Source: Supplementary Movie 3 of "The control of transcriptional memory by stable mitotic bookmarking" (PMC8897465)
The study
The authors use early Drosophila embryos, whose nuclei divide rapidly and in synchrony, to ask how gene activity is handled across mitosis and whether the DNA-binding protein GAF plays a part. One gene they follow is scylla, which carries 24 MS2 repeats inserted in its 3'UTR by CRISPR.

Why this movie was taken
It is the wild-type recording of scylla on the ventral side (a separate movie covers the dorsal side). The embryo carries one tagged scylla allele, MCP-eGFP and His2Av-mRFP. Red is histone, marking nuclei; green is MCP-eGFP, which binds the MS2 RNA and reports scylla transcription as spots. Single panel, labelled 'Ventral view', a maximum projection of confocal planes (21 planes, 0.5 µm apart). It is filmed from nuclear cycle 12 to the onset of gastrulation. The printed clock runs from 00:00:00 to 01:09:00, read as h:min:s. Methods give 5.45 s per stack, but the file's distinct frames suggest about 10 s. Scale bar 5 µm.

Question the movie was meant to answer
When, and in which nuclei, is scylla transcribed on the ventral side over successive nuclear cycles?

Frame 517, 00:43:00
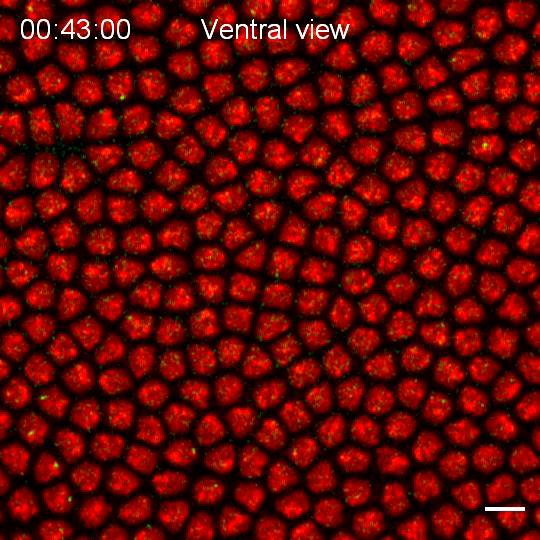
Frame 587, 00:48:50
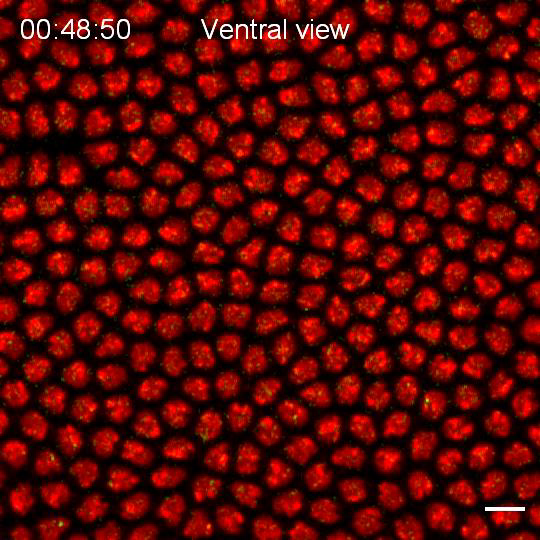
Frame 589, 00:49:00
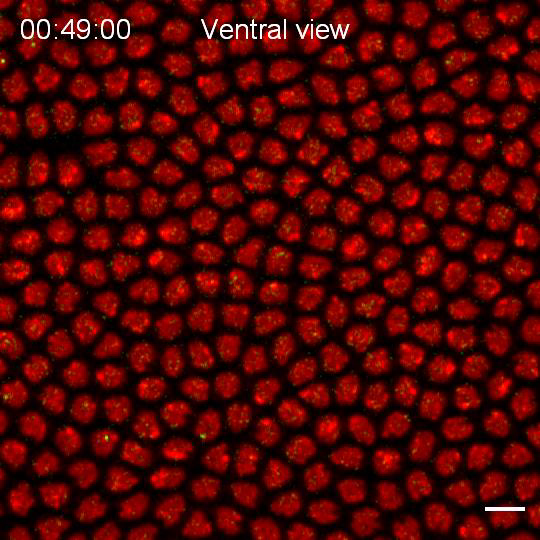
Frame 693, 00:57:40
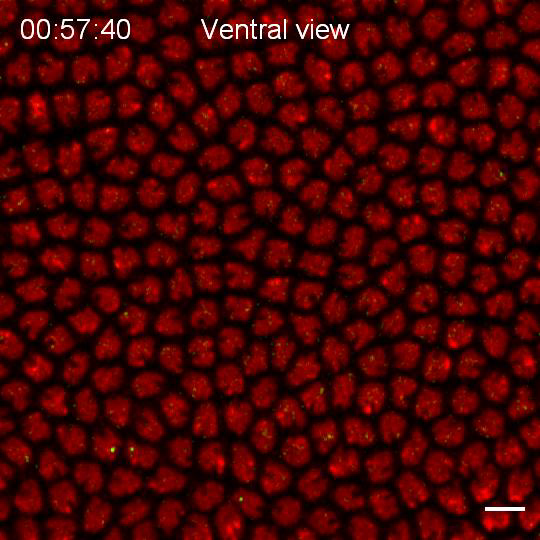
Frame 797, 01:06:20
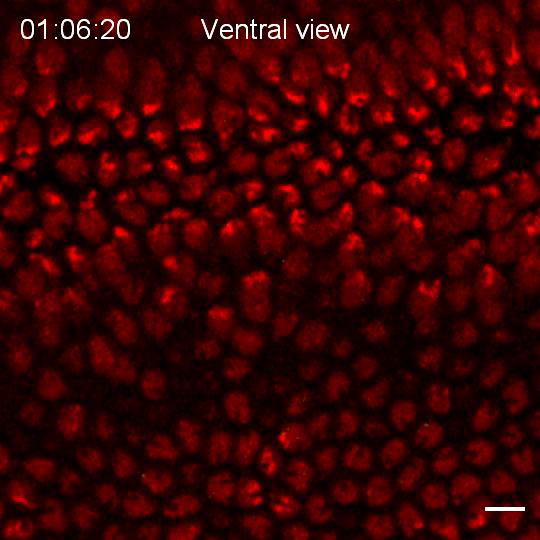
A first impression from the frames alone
Residual scylla activity may mark the mesoderm edge. After the main pulse, the rare foci lie mostly low in the field (for example at 41:20, 43:00, 55:10, 57:10-57:40, 01:03 and 01:05). By eye, many lie about eight or nine nuclear rows from the later furrow line, close to where nuclei stop tilting or sinking. Known mesoderm half-width is roughly nine cells, so late activity could fall at the mesoderm-mesectoderm border or just outside it. The final furrow therefore offers a fate map for re-reading the earlier foci: the early pulse would be mainly presumptive mesoderm, and late-starting, late-stopping nuclei would be edge or non-mesodermal cells. The notes gave a graded distance effect but not a fate boundary.

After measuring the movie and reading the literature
Late scylla activity clusters at the mesoderm edge
In one fly embryo, after the main burst of the gene scylla dies down, sparse weak activity persists mainly in a band about nine to twelve nuclear rows from the ventral midline, many of them nuclei that stay at the surface when the mesoderm folds in, but a second embryo did not clearly repeat this.

What cannot be tested here comes first. No mesoderm or mesectoderm marker was imaged, there is no snail mutant, and only one other ventral movie could be measured. That movie did not clearly repeat the result: 5 of 36 nuclei near the expected border against 22 of 217 elsewhere (p=0.17), with the border at the field edge.

Within Movie 3 the pattern is there. I tracked 273 nuclei back from the start of furrowing and used the furrow to place the midline. Between frames 589 and 741, 31 of 45 nuclei in rows 9-11 were active at some time, against 32 of 129 in rows 0-8. With a fixed brightness threshold the counts are 16 of 45 and 17 of 129. Re-choosing the best band in each permutation still gives p=2e-4, although neighbours are not independent. Activity falls again farther out (1 of 30 at that threshold), so this is a band rather than a slope. In matched rows, 17 of 28 nuclei still apical at 01:08 had been late-active, against 2 of 18 that sank, moved or lost their track. This precedes most folding, and red brightness and sharpness hardly change across these rows. So the location is about right for the mesoderm edge and just outside, in this embryo. It is not exclusive: about a quarter of inner nuclei are active too.

The band is already present from frame 497 to 587 (13 of 45 against 15 of 129, p=0.004; at the brightest threshold p=0.09), but not at 451-497. At a fixed threshold, ON time in the band declines steadily (21, 9, 3%). Together with the later onset away from the midline (rho 0.46), this favours a slow tail of a delayed pulse, which is what "residual" says. A separate late phase remains possible, since 7 of 20 late-active nuclei in these rows had not been active before. Background falls about fourfold, making weak foci easier to see late, so the relative rise after 589 is not proof.

The source paper's passages and Figs 4 and 5 deal with the first 25 minutes of nc14 and memory; I found no late edge pattern. Fig. 4b does show a sharply edged ventral domain. Supplementary Fig. 6 was not available. The nearest opened paper, on Notch-responsive m5/m8 and sim reporters, shows a late mesectoderm stripe. What remains new is a sparse, weak version for endogenous scylla, in one embryo, cause untested. Co-imaging sim or snail in several embryos would settle it.

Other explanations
1. Separate late phase at the edge, set by a border cue (0.2). For: 7/20 late-only nuclei; relative ON time rises after 589. Against: steady decline at a fixed threshold; sensitivity rises as background falls.
2. Chance or local pattern in one embryo (0.2). For: Movie 5 (p=0.17, 0.35; 541-621 opposite); neighbours not independent. Against: band-choice-corrected p=2e-4; left and right halves similar (8.9%, 10.0%).
3. Depth, background or tilt artefact (0.1). For: background lower at the bottom of the field; relative threshold also lifts far-side rows (20/43); tracking loss may mimic sinking. Against: present in 589-741 before most folding; outer rows not high; holds at >40 and >60.
4. General late ectodermal activity of which the border is the visible part (0.05). For: late foci in the dorsal movie (by eye). Against: activity drops beyond row 12 (1/30 at >40).

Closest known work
Nearest: PMC6706658 (opened, passages), MS2 reporters of the Notch-responsive m5/m8 and sim enhancers: early broad or scattered activity, for m5/m8 about 20 min of silence in nc14, then a mesectoderm stripe. Same: early activity, then late nc14 activity at the mesoderm edge. Differs: other genes, synchronous and sustained. Left as new: endogenous scylla, sparse, weak, 3-4 rows, in one embryo. PMC9569333 (opened, passage), highlight of Levo 2022, live scyl and chrb imaging; no edge pattern in the passage, and the primary paper was not read. PMC8035076 (opened): no match for scyl. PMC12898112 (not opened, abstract listing only): Notch in the ventral mesoderm. Searches found no paper on scylla showing this; older in situ work was not readable.

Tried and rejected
Raw foci without nuclear tracking: swamped by MCP speckle until about frame 600. Frame-wide relative threshold alone: supplemented by local and absolute ones, same band. My own first reading that 497-587 has no bias: rejected, because a monotonic test misses a band. A matching upper border: outside the field; far-side signal not seen at absolute thresholds. Apparent Movie 5 enrichment at the top: no longer significant after masking the printed label.

